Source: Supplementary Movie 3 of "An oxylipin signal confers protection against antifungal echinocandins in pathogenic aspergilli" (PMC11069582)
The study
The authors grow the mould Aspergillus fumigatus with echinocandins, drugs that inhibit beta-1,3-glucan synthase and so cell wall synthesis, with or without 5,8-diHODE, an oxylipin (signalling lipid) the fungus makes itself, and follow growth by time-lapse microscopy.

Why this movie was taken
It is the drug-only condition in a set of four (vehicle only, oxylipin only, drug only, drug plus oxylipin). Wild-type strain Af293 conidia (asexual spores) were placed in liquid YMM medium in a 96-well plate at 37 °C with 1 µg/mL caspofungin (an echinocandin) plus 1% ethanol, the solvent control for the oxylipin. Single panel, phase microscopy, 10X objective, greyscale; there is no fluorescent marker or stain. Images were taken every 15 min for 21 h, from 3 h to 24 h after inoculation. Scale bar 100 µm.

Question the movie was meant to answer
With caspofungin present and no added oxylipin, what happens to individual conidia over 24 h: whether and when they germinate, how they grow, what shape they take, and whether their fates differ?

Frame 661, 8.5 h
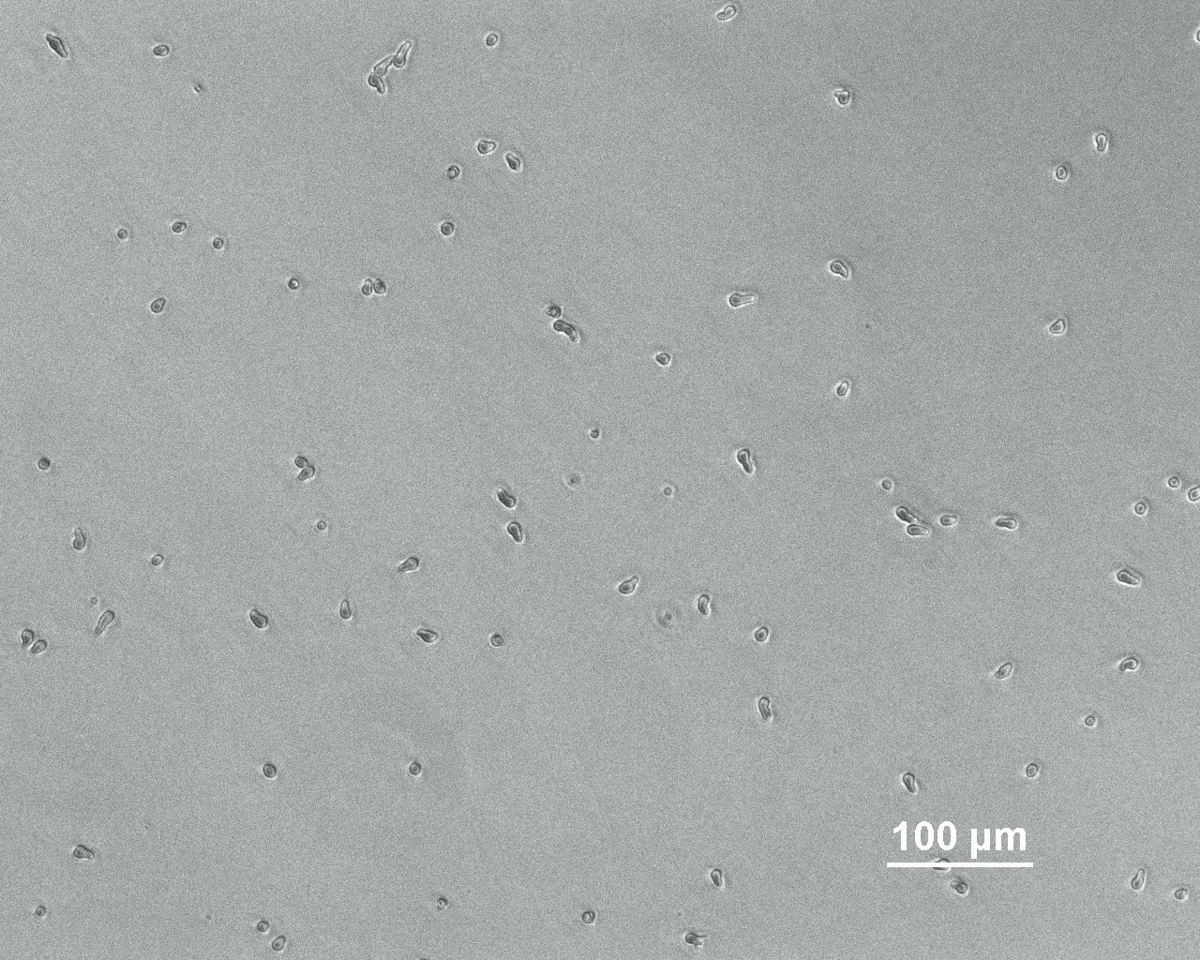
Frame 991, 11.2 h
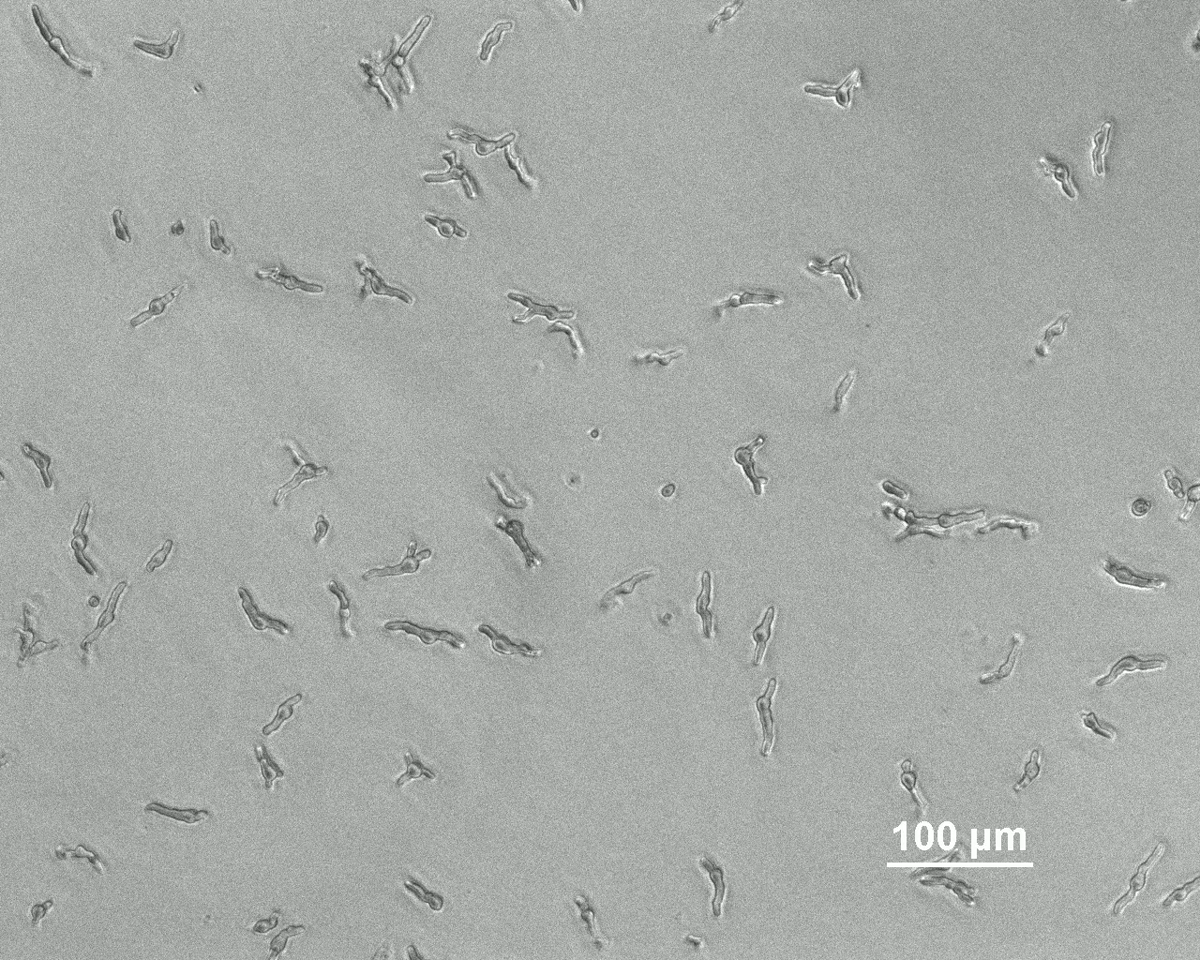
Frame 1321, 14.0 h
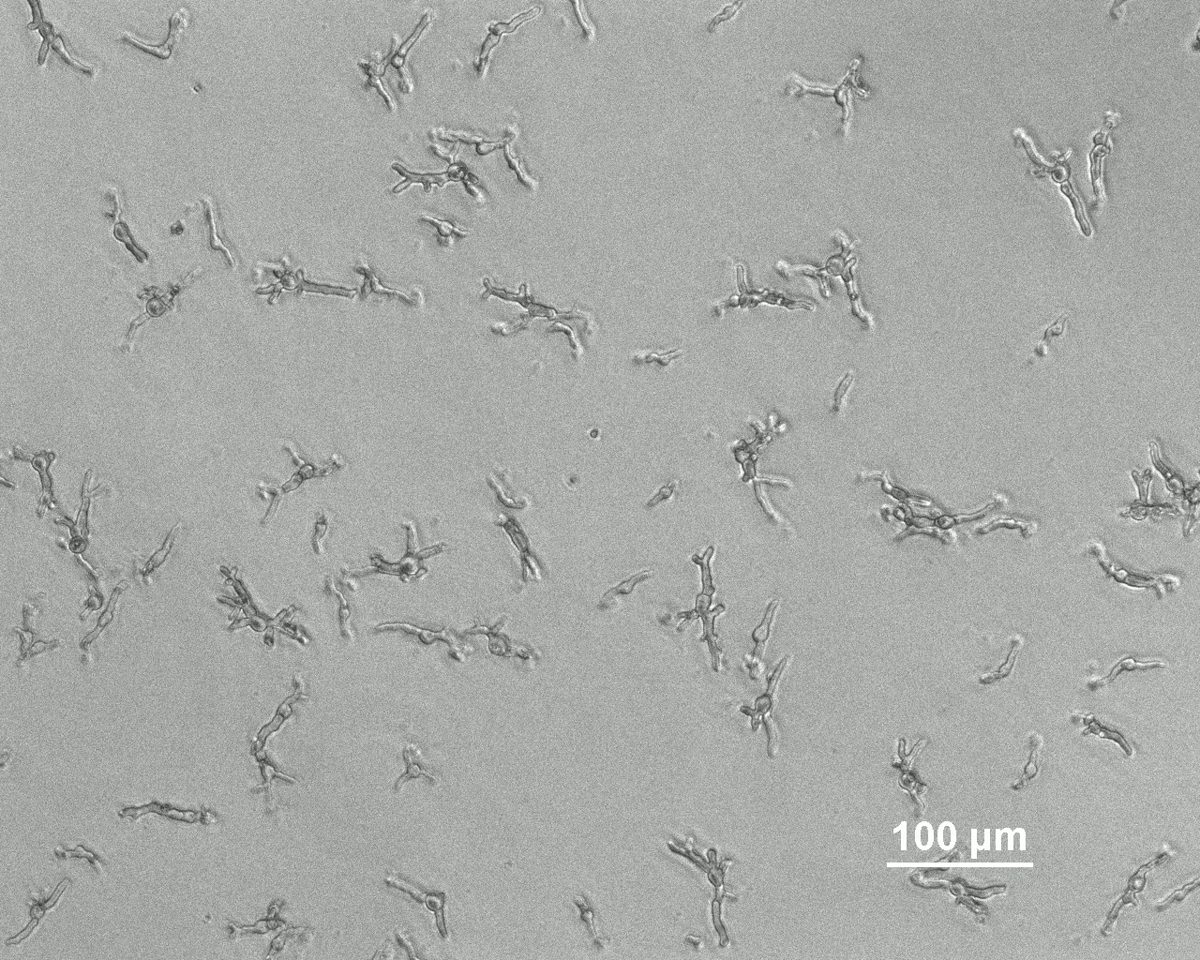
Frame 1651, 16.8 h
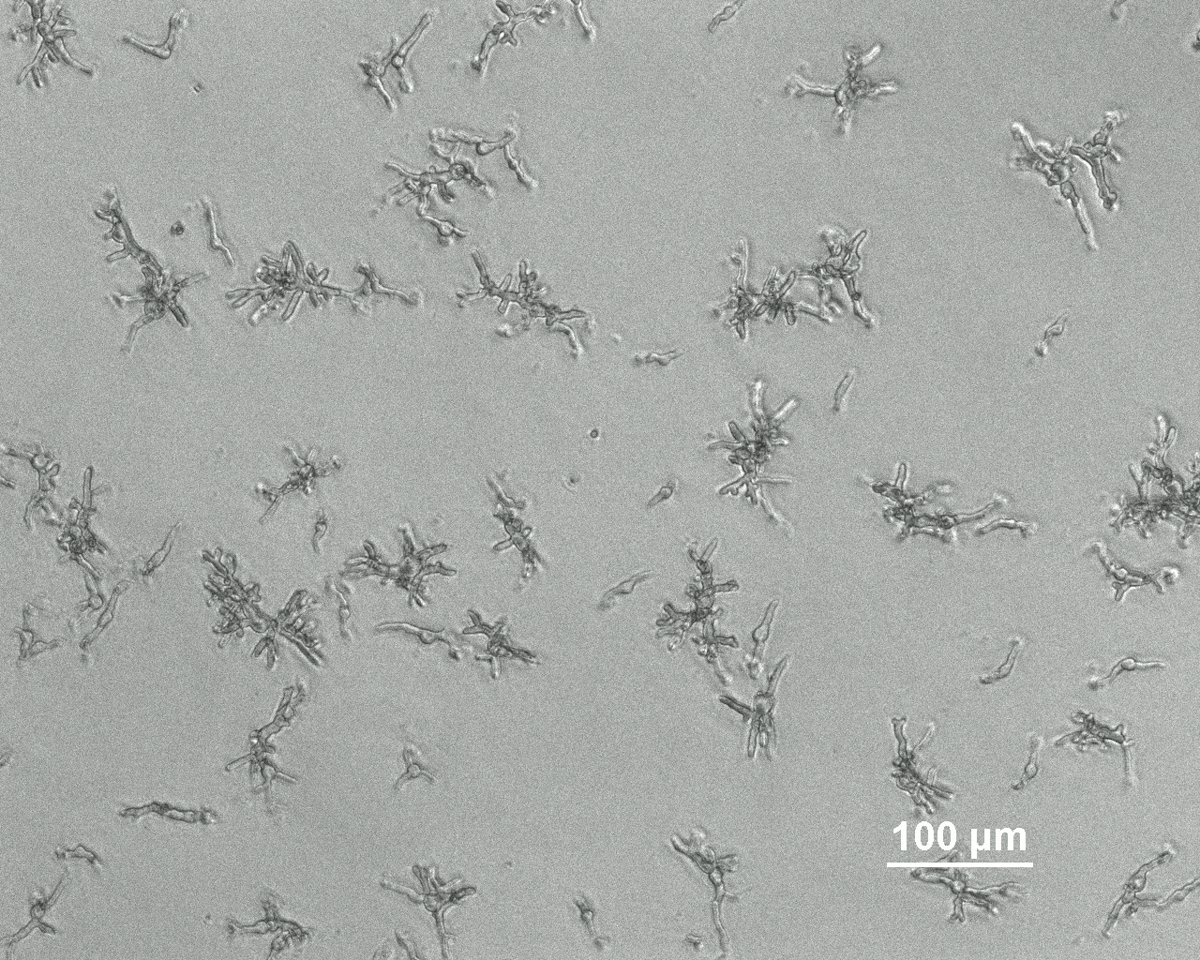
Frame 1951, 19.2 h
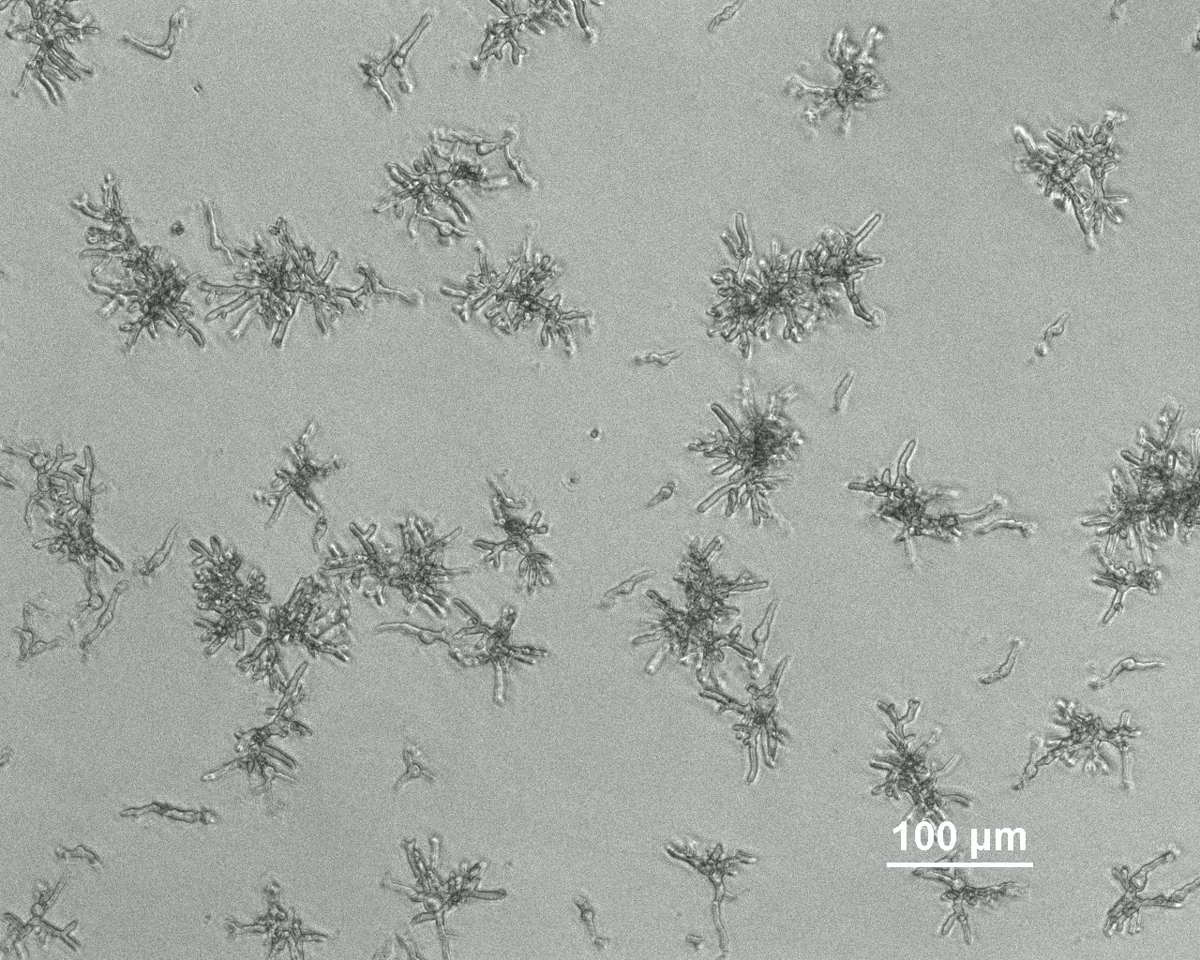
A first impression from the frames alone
Lysis comes as one wave, and survivors then become largely resistant to bursting. Frames: sudden loss of refractile contents begins at about 10.25 h, peaks at 12-13.5 h and is rare after about 14-15 h, although the number of growing tips rises many-fold and the drug is not known to have been removed. Loss per tip therefore falls even more sharply than loss per germling. Inference: survivors may have remodelled their walls (chitin, recovered glucan synthase activity), or the wave may have selected already tolerant germlings. Drug depletion could also explain it, but survivors keep the compact hyperbranched form to 24 h, which argues against full drug loss.

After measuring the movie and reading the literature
Early bursting wave, quiet spell, then bursting returns
In one field of mould under caspofungin, 26 of 52 young germlings died, nearly all in a bout of bursting at about 10 to 14 hours; bursting then became rare for some hours but returned after about 18.5 hours, so lasting resistance of the survivors is not shown.

The test this claim most needs, bursts per living tip, was not made: tips in dense colonies could not be counted, and area stands in. Septa, wall chemistry and drug level cannot be seen in this movie.

What is seen. Caspofungin blocks wall synthesis and growing tips burst. The file holds 85 real images with under 1 px of shift. I searched for abrupt, lasting loss of contrast and scored candidates by eye with times hidden. Of 65 clear bursts, none came before 10 h, 30 at 10-14 h, 8 at 14-18.5 h and 27 after 18.5 h. The wave and the lull are real; 'rare afterwards' is not, because bursting returns.

Does it return at full strength? Raw rates say no: 4.4, 0.6 and 1.0 per unit area, and still about half the wave rate per rim or new area. But artificial bursts at the colony rim were found 65% of the time early and 21% late. Corrected for this, late bursting is lower than in the wave per area and no lower per rim or new growth. In colony interiors recall did not fall, so this correction is an upper case. Partial protection remains possible; lasting resistance is not shown.

Fates. Of 52 isolated germlings, 26 became permanent ghosts and 26 rosettes. At least 8 of the 26 survivors had lost a tip first, including the named upper-right pair, which branched again near the spore body. That speaks against pure selection, but leaves 18 survivors undecided. I infer that undivided young germ tubes lose everything while divided ones regrow. A link between germling size and burst time was weak and lost significance without one outlier.

Other movies. CEA10 with caspofungin alone also shows a wave (23 bursts at 10-14 h); two of two oxylipin co-treatments do not (1 and 2). All four burst after 14 h. Late rates overlap with and without oxylipin, though CEA10 at 14-18.5 h was three-fold higher without it, and its count does not rise late. These are single fields, unblinded outside Movie 3 and not matched for colony age.

What is known. The paper reports germling lysis, about 45% survival at 16 h in Fig. 2, and proposes lysis before the first septum. Walker 2015 already shows tip lysis followed by chitin-rich microcolonies, and a 2025 study states that regrown tips can lyse again. What remains new is only the timing, and a tentative hint that the oxylipin protects the early stage more than later tips.

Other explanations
1) Lasting resistance from wall remodelling: about 15% as stated. For: lull; raw rates lower in all three denominators; caspofungin raises chitin. Against: 27 bursts after 18.5 h; late recall loss. Partial or temporary protection is about 40% and can coexist with the best explanation.
2) Selection of tolerant germlings: about 15%. Against: at least 8 of 26 survivors had lost a tip themselves. Not excluded for the other 18.
3) Drug depletion: about 10%. Not measured. Against: colonies stay compact and burst again.
4) Hidden events: about 50% that they account for most of the late (after 18.5 h) fall. For: rim recall 65% to 21%. Against: interior recall unchanged. They do not account for the lull, when rim recall was 41-47% while raw rate fell 7-fold.

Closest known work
Nearest: PMC4576100 (Walker 2015, opened at passages): caspofungin first lyses tips, then thickened hyphae and chitin-rich microcolonies emerge in continued drug, with intrahyphal growth. Same sequence. Differs: hyphae pregrown before high drug in the main imaging; no burst rate seen in the passages.
PMC12884456 (2025, opened): 33 of 81 lysed tips resuscitated and stayed susceptible to later lysis; pregrown hyphae.
PMC11069582 (source, opened): germling death and survivors, 16 h endpoints.
PMC13321839 (2026, opened): ZfpA, chitin and tip lysis; endpoints in the passages read.
PMC9239232 (opened): paradoxical growth as tolerance; colony assays.
PMC8809332 (abstract only): septa and wall stress in A. nidulans.
Left as new: only the timing (wave, lull, return) and similar late raw rates with and without oxylipin.

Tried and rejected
Automatic counts alone: rejected, late candidates are often colony movement, so bursts were scored by eye. Candidates with contrast loss under 15% were not scored, so totals are lower bounds. Late close-ups of three regions gave too few tips for a direct rate. First detector run gave no output and was rerun. Splices and drift excluded. Not run, for lack of calls: direct tip counts, age matching between movies, recall in other movies, Movies 2, 5 and 6.

